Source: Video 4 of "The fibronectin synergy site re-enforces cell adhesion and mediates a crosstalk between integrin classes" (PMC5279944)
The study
Fibronectin (FN) is a matrix protein that cells bind through integrins, mainly at its RGD motif. A nearby "synergy site" also binds α5β1 integrin but not αv-class integrins. The authors made mice in which two arginines of this site are changed to alanine (FNsyn), and test what the site does in animals and in cultured cells.

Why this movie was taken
To look at β1-class integrins without αv integrins. The cells are immortalised mouse kidney fibroblasts that lost their integrins and were given back β1 only (pKO-β1), so they express α5β1. They were starved overnight and put in a chamber slide coated with 10 µg/ml plasma FN purified from the mutant mice (pFNsyn). Video 3 is the companion on normal FN. Single panel, greyscale transmitted light, no fluorescent marker. One frame every 90 s; printed clock (h:min:s) runs from 00:00:00 to 03:00:00. The scale bar has no printed length.

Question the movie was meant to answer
How do the shape, spread area and attachment of these cells behave over time on FN without a working synergy site?

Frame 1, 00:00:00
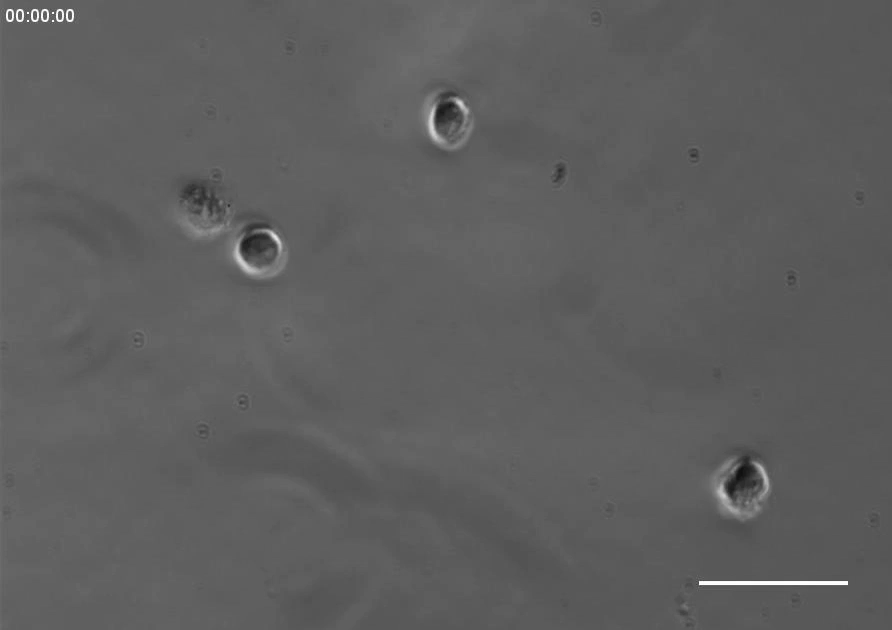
These fibroblasts carry β1-class integrins alone, so α5β1 has to do most of the work of gripping fibronectin. The integrin's head binds the RGD motif, while on normal fibronectin α5 also contacts the neighbouring synergy site. From other work, that second contact strengthens the bond, especially when actomyosin pulls on it through talin and kindlin. Bound integrins then cluster, signal through FAK, Src and Rac, and drive actin polymerisation that pushes a lamellipodium outward, flattening the cell while young adhesions hold the edge down. Here RGD is intact but the synergy arginines are gone, and no αv integrin can compensate, so the experiment asks whether RGD binding alone can support spreading and keep the cells attached under their own contraction.

At time zero the cells have barely engaged the substrate. Three of the four are compact and nearly spherical, with the strong refractile rim of thick, unspread cells dominated by cortical tension, and none shows a clear lamella. The fourth, beside one of the round cells, is granular and lacks the sharp rim; it may be starting to flatten, be unhealthy, or simply lie at another focal height. A single frame cannot show whether any of them is firmly attached or merely resting on the fibronectin.

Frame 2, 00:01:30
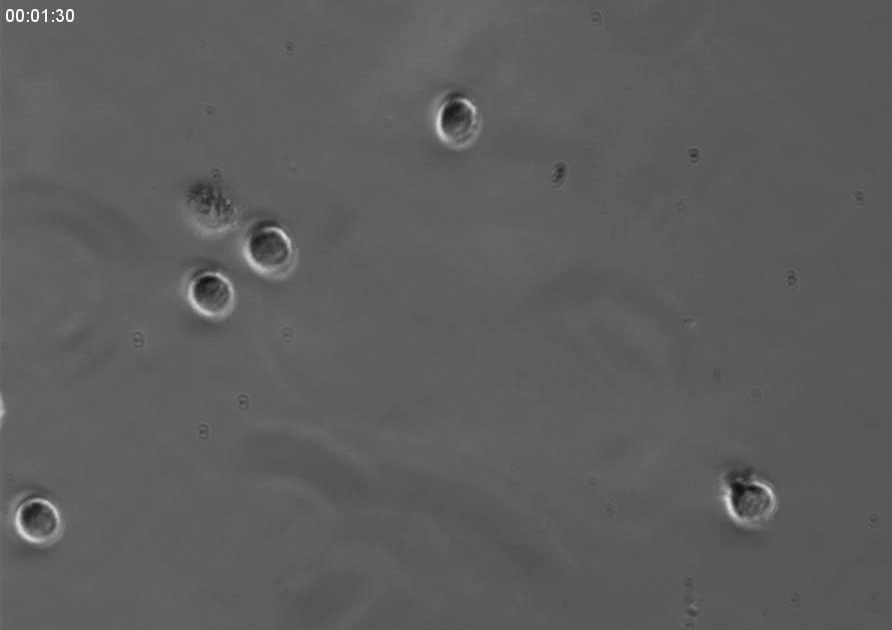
The cells are still settling onto the fibronectin, and spreading has not begun. Two more round cells now lie in the field, one beside the original pair, with the edge of a third just entering. At 90 s this is far too fast for crawling, so they were probably carried in by sedimentation or medium flow and have only just touched down. A large blurred ring has also appeared over the empty middle of the field, probably another cell still sinking above the focal plane.

Three of the original cells shifted together by nearly the same amount, about a fifth of a diameter, which a movement of the chamber would explain as well as loose contacts; the small specks stayed put and may lie in the optics. Only the isolated cell, opposite the new arrivals, took its own course, so it at least is probably weakly held. It now carries a dark knob on one side, possibly a bleb or adhering debris.

No cell shows a lamella, so α5β1–RGD engagement has not yet produced visible Rac-driven protrusion; this early, that says nothing about the missing synergy site. The granular cell has not widened, which weakens the idea that it was flattening.

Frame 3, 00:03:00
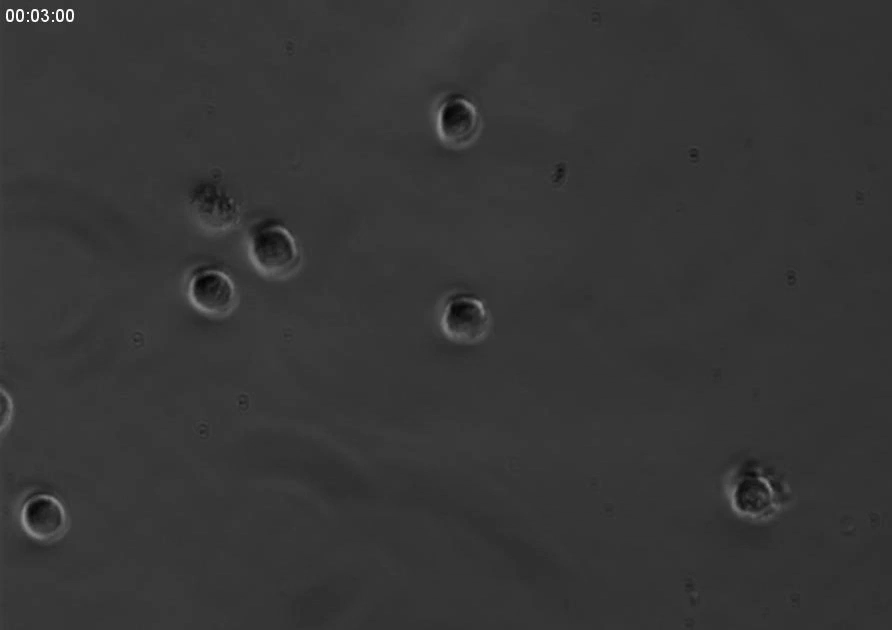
The population is still landing, and the cells already down are not yet equally secured. A new round cell has appeared in the empty middle of the field, most likely settling out of the medium, since no cell crawls that far in 90 s. Among its neighbours the uppermost cell stayed put, while the paired cells slipped by less than a tenth of a diameter and the lower corner cell by slightly more. Such unequal shifts cannot come from the chamber moving as a whole, so some cells probably still rest on few or weak α5β1–RGD bonds. One interval cannot show whether the uppermost cell's stillness means grip.

The isolated cell that carried a dark knob now has several small, rounded, irregular bulges on two sides. That favours blebbing over a single piece of debris: contractile cortex probably squeezes the cytoplasm and lifts membrane where its attachment to actin is weak. In other cells blebbing often precedes spreading, but it can also signal damage.

No cell has a flat lamella yet, and the dimmer illumination makes rim brightness an unreliable guide to flattening. It remains too early to judge the missing synergy site.

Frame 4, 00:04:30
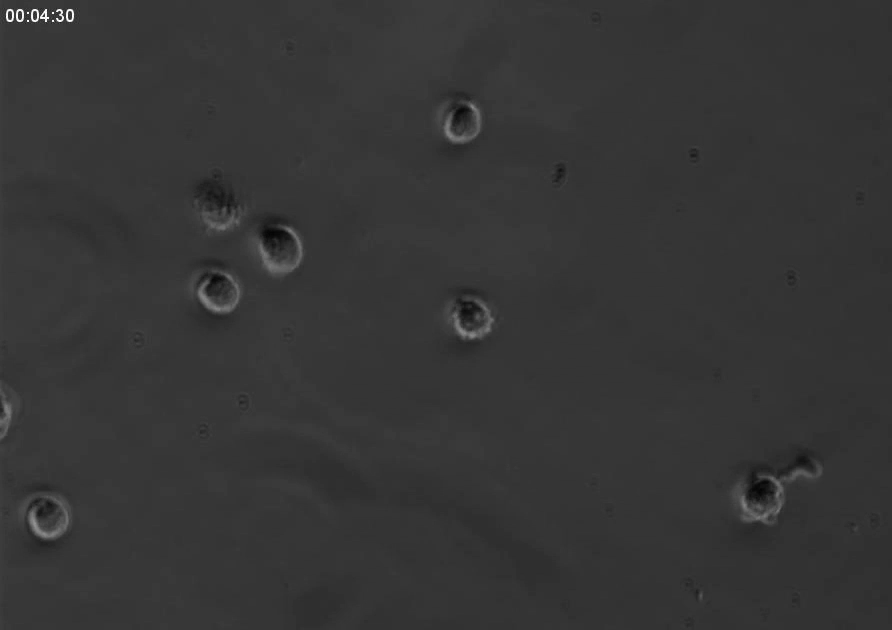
The cell surfaces are becoming active before any cell has spread. The blebbing isolated cell now has a thin, kinked process about a cell diameter long, on the side that carried bulges, and keeps small bulges along its lower edge. Such rapid, irregular growth looks unlike a Rac-driven lamella. More likely a bleb or loose membrane was drawn out, perhaps by flow, although a clinging strand of debris remains possible. The most recently landed cell, smooth before, now has a finely scalloped edge, probably small blebs or short actin-based projections starting to probe the fibronectin, though a focus change may be making its surface easier to see.

All the cells, including the granular one and the newcomer, shifted the same way by a similar distance, about a fifth of a diameter. So uniform a step is best explained by the chamber moving, and it says little about how firmly α5β1–RGD bonds hold. No broad lamella has formed, so the synergy site's role remains untested.

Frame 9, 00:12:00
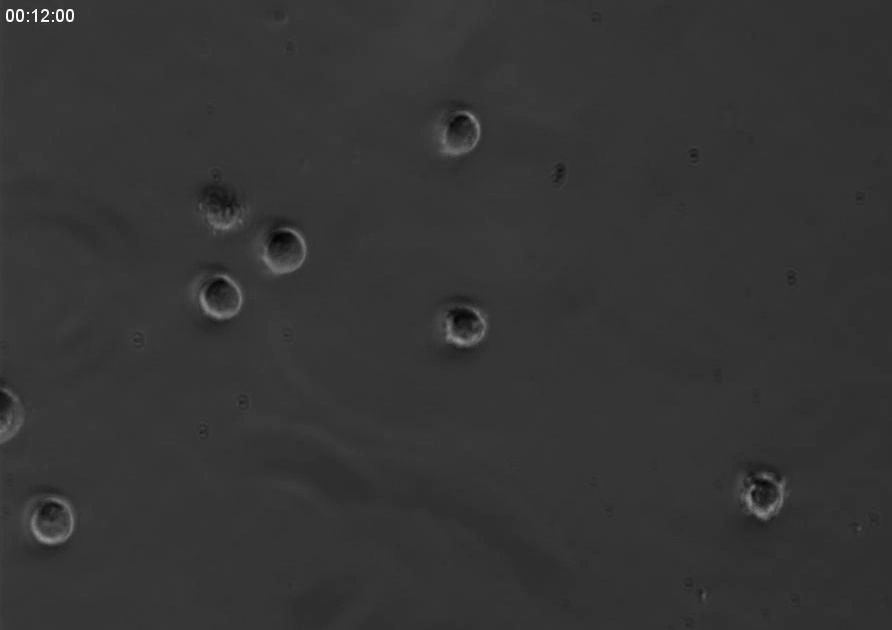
The cells stay in the rounded, pre-spreading state 12 minutes in: cortical tension still sets their shape, and α5β1–RGD binding has not produced a visible lamella.

The surface activity is transient. The isolated cell lost its long process within 90 s, briefly showed a short stub, and is now compact with a changing knobbly rim. Retraction of a bleb or membrane tether fits, though detachment of a clinging strand is possible. The central cell's scalloped edge also keeps remodelling without gaining area, so its projections are probably probing or blebbing rather than building stable adhesions. The granular cell has not widened.

Most displacement was shared and briefly reversed, as a moving chamber would do. The uppermost and central cells nevertheless moved relative to the others by up to about a quarter diameter, so they at least may be loosely held. On normal fibronectin, in the companion movie, all six settled cells already have a thin lamella or a flattened body at 12 minutes. The delay here therefore fits weak engagement without the synergy site, although one field of each cannot exclude a difference in cell preparation.

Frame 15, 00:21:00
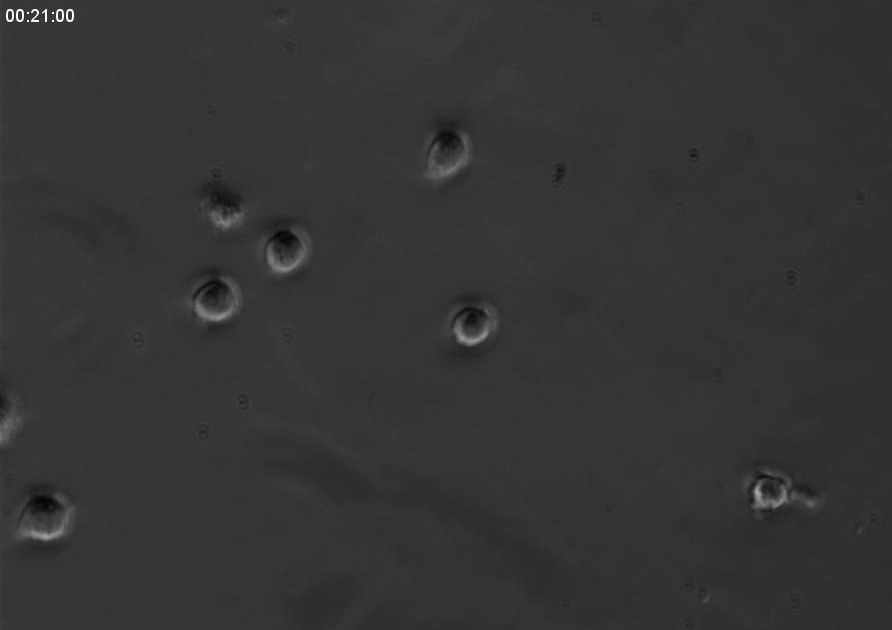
The first cells are now shifting from rounded to anchored, polarised shapes, so RGD binding by α5β1 apparently can start spreading without the synergy site. The cell at the field edge pushed out an irregular, spiky fan from about 13:30. The uppermost cell put out a faint projection at about 16 min, which widened into a skirt and left the cell pear-shaped. Its body moved steadily about half a diameter toward that side while nearby cells barely shifted. Probably Rac-driven actin extends the edge and new adhesions there let myosin pull the body after it, although the drift began before the projection was visible. The lower corner cell has also broadened into a flat, asymmetric base.

Spreading is uneven: the paired round cells remain compact, and the central cell has lost its scalloped edge and rounded up, so its probing did not stabilise.

The isolated cell twice extended a process, in different directions, and retracted the first within about 3 min. This repetition favours blebbing or membrane tethers over clinging debris, without productive spreading.

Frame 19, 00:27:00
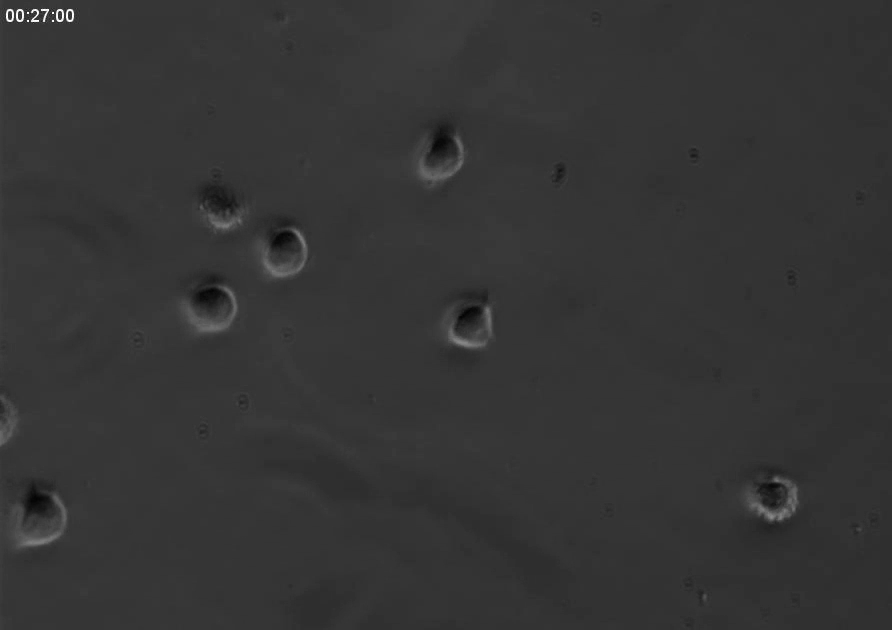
Attachment is now spreading to cells that had lagged, and it starts at a few discrete points instead of all around the edge. The central cell was still round at 24 min; by 25:30 it had put out short projections on opposite sides. One is gone by 27 min, while at the other a sharp corner now bounds a nearly straight edge. A straight edge running to a corner would fit cortex under actomyosin tension, held by local adhesions, but a shape seen at one time point does not show that α5β1–RGD contacts are bearing lasting load. Each of the paired cells has also gained a low, faint skirt on one side, so they are no longer simply compact. Rim shading changed in all cells at about 24 min, probably from focus, so I rely on outline.

The uppermost and lower corner cells stay asymmetric, with pointed tops, but gain little area. The isolated cell withdrew its process by 24 min and now bears short knobs around its rim, resembling the granular cell. Both probably remain in surface blebbing or probing without productive spreading.

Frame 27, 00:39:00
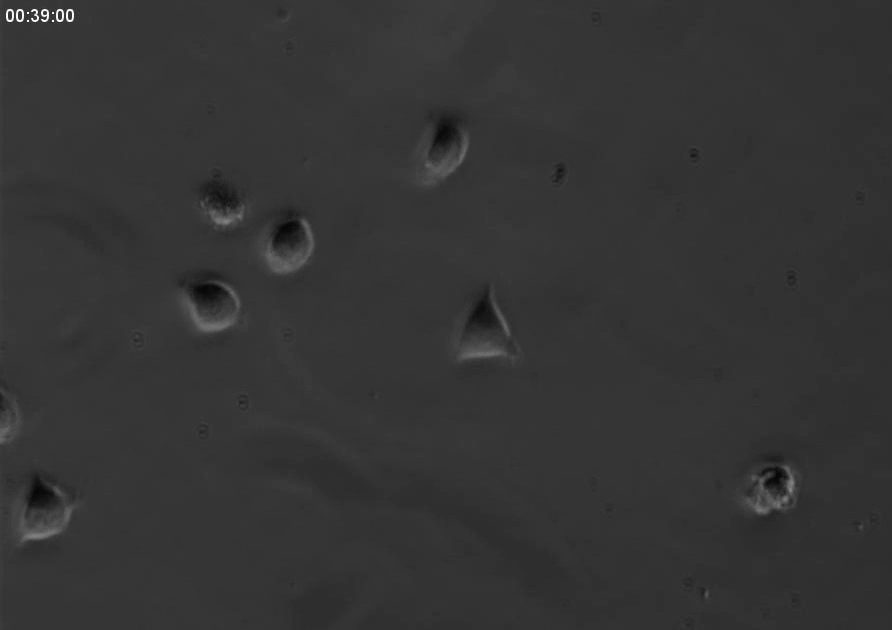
The central cell makes the interval's clearest step from round to anchored, so α5β1–RGD bonds without the synergy site can hold a contractile cell, at least briefly. Its straight edge had rounded up again by 28:30, though a small tip persisted. From 33 min the cell grew corners at its base, and by 37:30 it was a widened triangle with inward-curving sides, still present at 39 min and covering about a third more area than at 27 min. Corners joined by straight or concave edges suggest clustered adhesions resisting actomyosin tension while actin protrusion advances the tips.

The other cells lag. The uppermost cell lengthens along its skirt, and the lower corner cell gains additional points. One of the paired cells keeps a new corner, whereas the other's pointed tip came and went from about 30 min and was withdrawn by 39, probably because its adhesions failed to mature. The granular cell is unchanged; the isolated cell briefly became compact, then bulged again, still blebbing without spreading.

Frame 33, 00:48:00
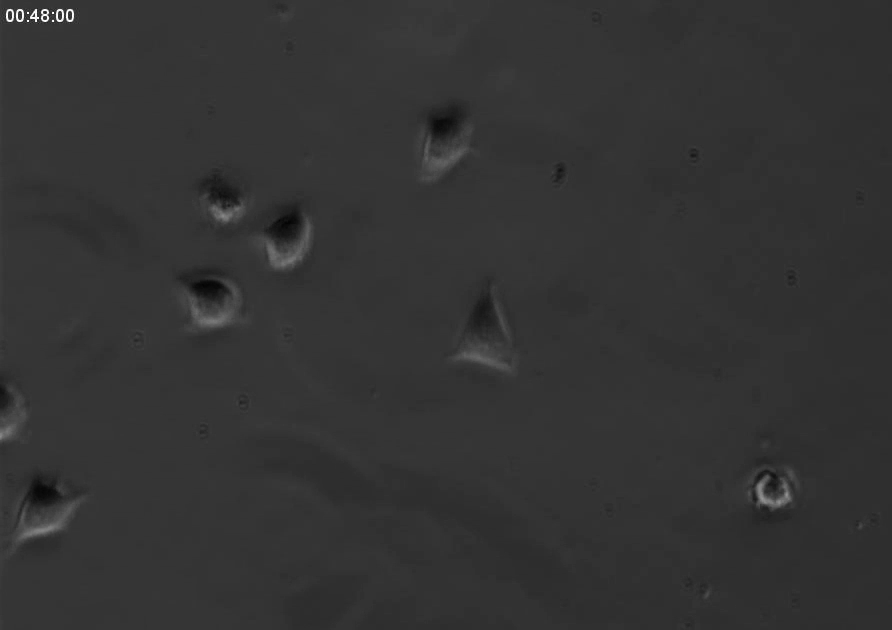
Discrete anchoring is now the common way these cells spread, and α5β1–RGD adhesions can persist under tension. The central cell has kept its triangular shape for about 10 minutes and is slightly larger and probably flatter, so its grip is more than momentary. One basal corner kept extending and reshaping before sharpening again, probably as actin-driven protrusion and adhesion turnover repositioned that anchor.

The lower corner cell changed most, mainly after 45 min: it drew out into two opposed points joined by straighter edges, as expected if myosin pulls between separated adhesions. The lower paired cell keeps its old corner and gains points along a flattened base.

Other contacts are still provisional. The uppermost cell's long spike at 46:30 was gone by 48 min, with a shorter one on the same flank, and the upper paired cell briefly became teardrop-shaped before forming a side corner. The granular and isolated cells remain unspread. On normal fibronectin, in the companion movie, most cells of this age have passed through a lamella stage and are elongated or flat, although two have drawn back into knobbly bodies. The pace here therefore looks slower, but pointed shapes are not special to the mutant substrate.

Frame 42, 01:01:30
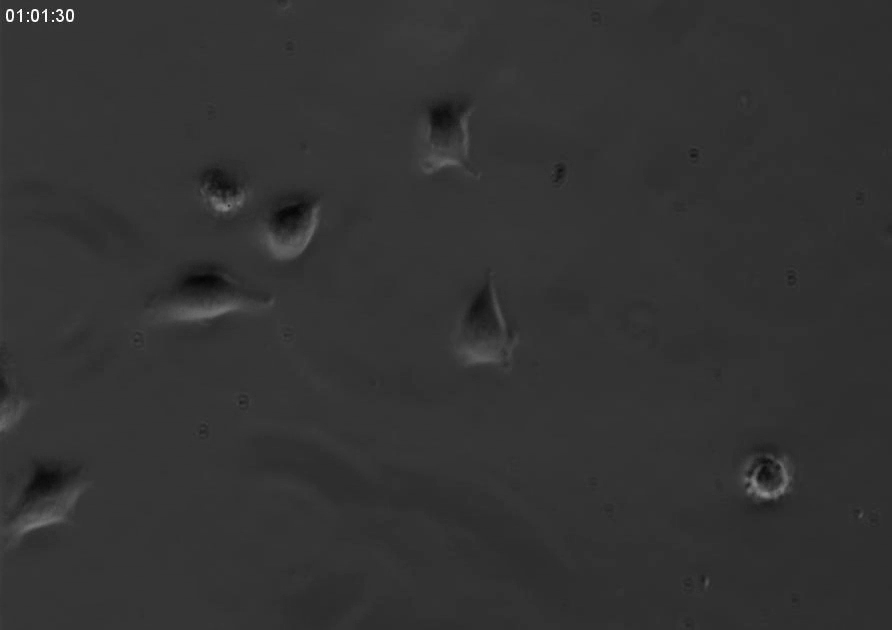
Spreading now reaches its clearest elongated form: the lower paired cell has changed from a rounded body into a low spindle about half again as long as at 48 min. It did not simply build on its old corner, which was gone by 54 min. Instead, a faint skirt formed along the base, and from about 54 min the points at its two ends grew out in opposite directions. Probably actin protrusion advanced both ends while new α5β1–RGD adhesions held them and myosin tension drew the cell along that axis.

The uppermost cell became four-cornered with inward-curving sides by 61:30, so it now appears held at several points. The cell at the field edge instead pushed out a thin, curved lamella at 54–57 min, which did not last. Individual anchors still turn over: the central cell keeps its apex, but one basal corner has rounded off, while the upper paired cell lost its side corner, became scalloped, then formed a tip on the opposite flank. Without the synergy site, spreading continues despite this exchange of contacts; cells on normal fibronectin in the companion movie also withdraw spread edges at this age, so turnover alone is not a sign of the mutation. The granular and isolated cells remain round and knobbly.

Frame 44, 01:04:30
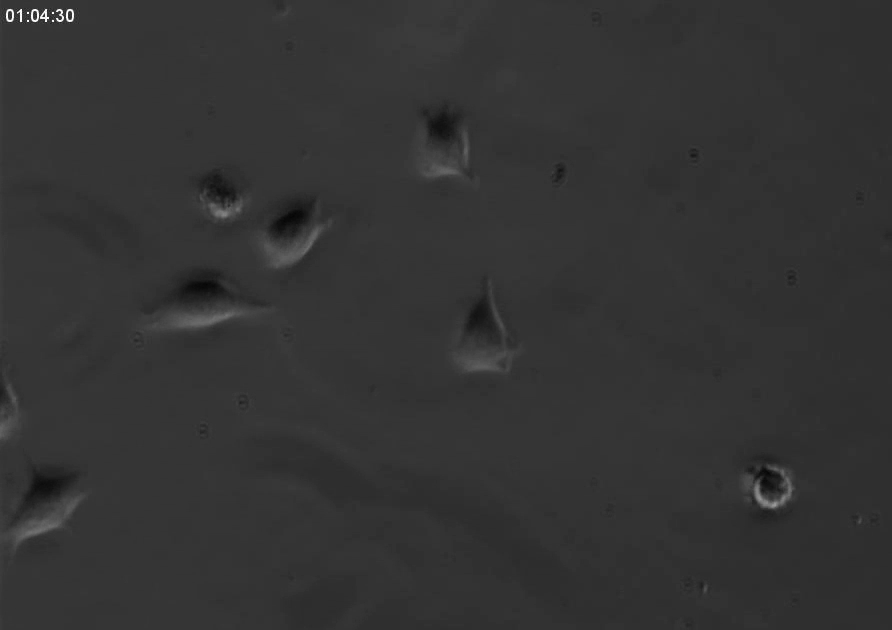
The upper paired cell, until now the less settled of the pair, is moving toward multipoint anchorage. Within 3 minutes its single tip became two short prongs with an inward-curving edge between them, and its rounded base turned more angular. New α5β1–RGD contacts probably now resist myosin tension at both prongs, though they are too young to call stable given this cell's earlier lost corners.

In the uppermost cell, the arched edge between its two basal corners filled in, mostly by 01:03. Because the corners stayed put, local actin protrusion between anchors, perhaps with relaxed tension along that edge, explains this better than losing an anchor. Short spikes on its opposite side suggest continued probing.

The spindle keeps both tapered ends and the central cell its apex, so some adhesions persist without the synergy site. The isolated cell lost most of its rim knobs but stayed round: bleb retraction without spreading.

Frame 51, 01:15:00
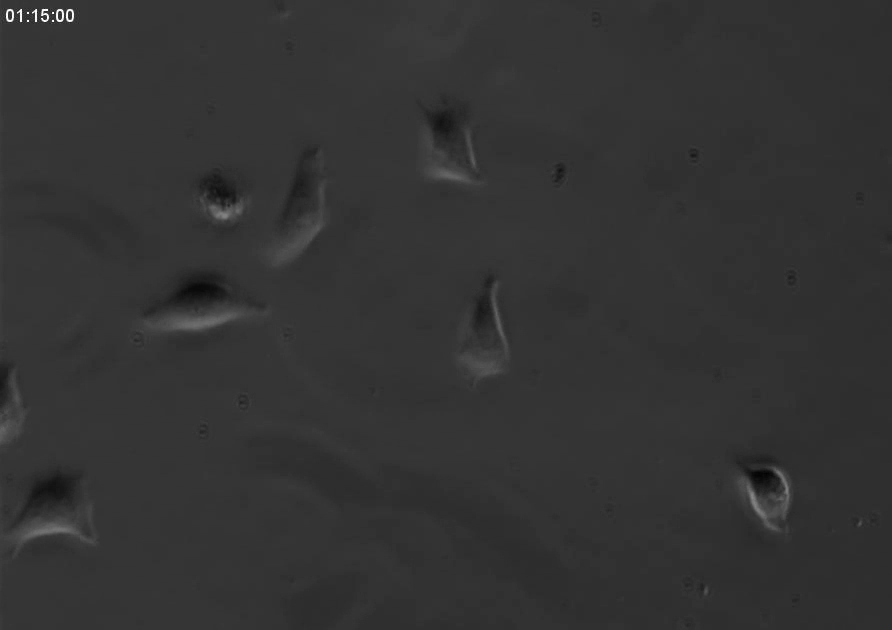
The isolated cell, long stuck in blebbing, now begins to polarise, so α5β1–RGD binding can engage even after more than an hour of delay. It stayed round through 01:09, losing its rim knobs, extended a small basal process by 01:12, and was a two-pointed teardrop by 01:15. Its earlier blebbing therefore looks more like slow spreading than terminal damage, though this cell's past processes did not last.

The upper paired cell changes most: its body lengthened by about two-fifths, mainly after 01:09, and lost shading contrast, suggesting it thinned. One of its two prongs advanced to become the blunt leading end, while the other stayed in place as a blunt corner on the flank, with an inward-curving edge still running between them. Protrusion probably pulled ahead at one site while the older adhesion continued to hold the side.

The lower corner cell now has an arched base between two sharp corners, consistent with myosin pulling against held adhesions. The central cell instead narrowed as its basal corner rounded off, so anchors still turn over. The spindle holds its shape, and the granular cell remains unspread.

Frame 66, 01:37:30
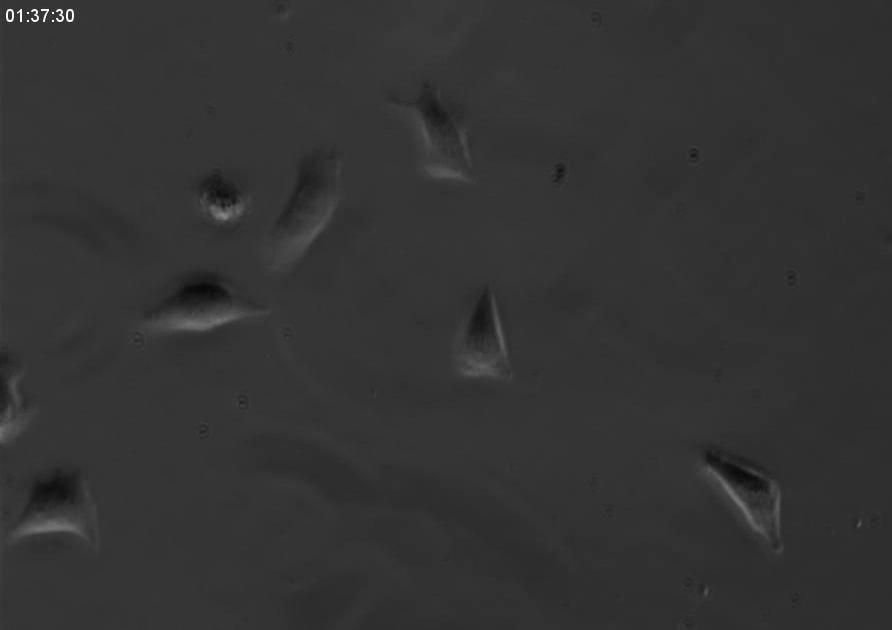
The isolated cell completes its late shift from blebbing to anchored spreading, which supports slow engagement over terminal damage. By 01:22:30 its base had squared into two corners joined by an inward-curving edge. These merged into a single tapered end by 01:33, while the opposite tip kept advancing, leaving the cell about two-fifths longer and nearly straight-sided. Probably α5β1–RGD adhesions tested several sites, and myosin tension then lined the cell up along the pair that held.

The same selection of anchors shows elsewhere. The uppermost cell keeps its basal corners, but its spikes, long only probing, resolved from about 01:33 into a branched, drawn-out end as the body narrowed. The central cell regained sharp basal corners by 01:33, and its apex drew back slightly. The upper paired cell blunted its tip and broadened, more like a lamella than a tensed point.

The spindle and lower corner cell largely hold, and the granular cell remains unspread. The field-edge cell repeatedly extends a thin sheet on one side, but no cell has become ringed by a lamella. In the companion movie, the same β1-only cells on normal fibronectin formed such rings within minutes of settling, so lack of αv integrins alone does not explain their absence; the missing synergy contact is the likelier cause.

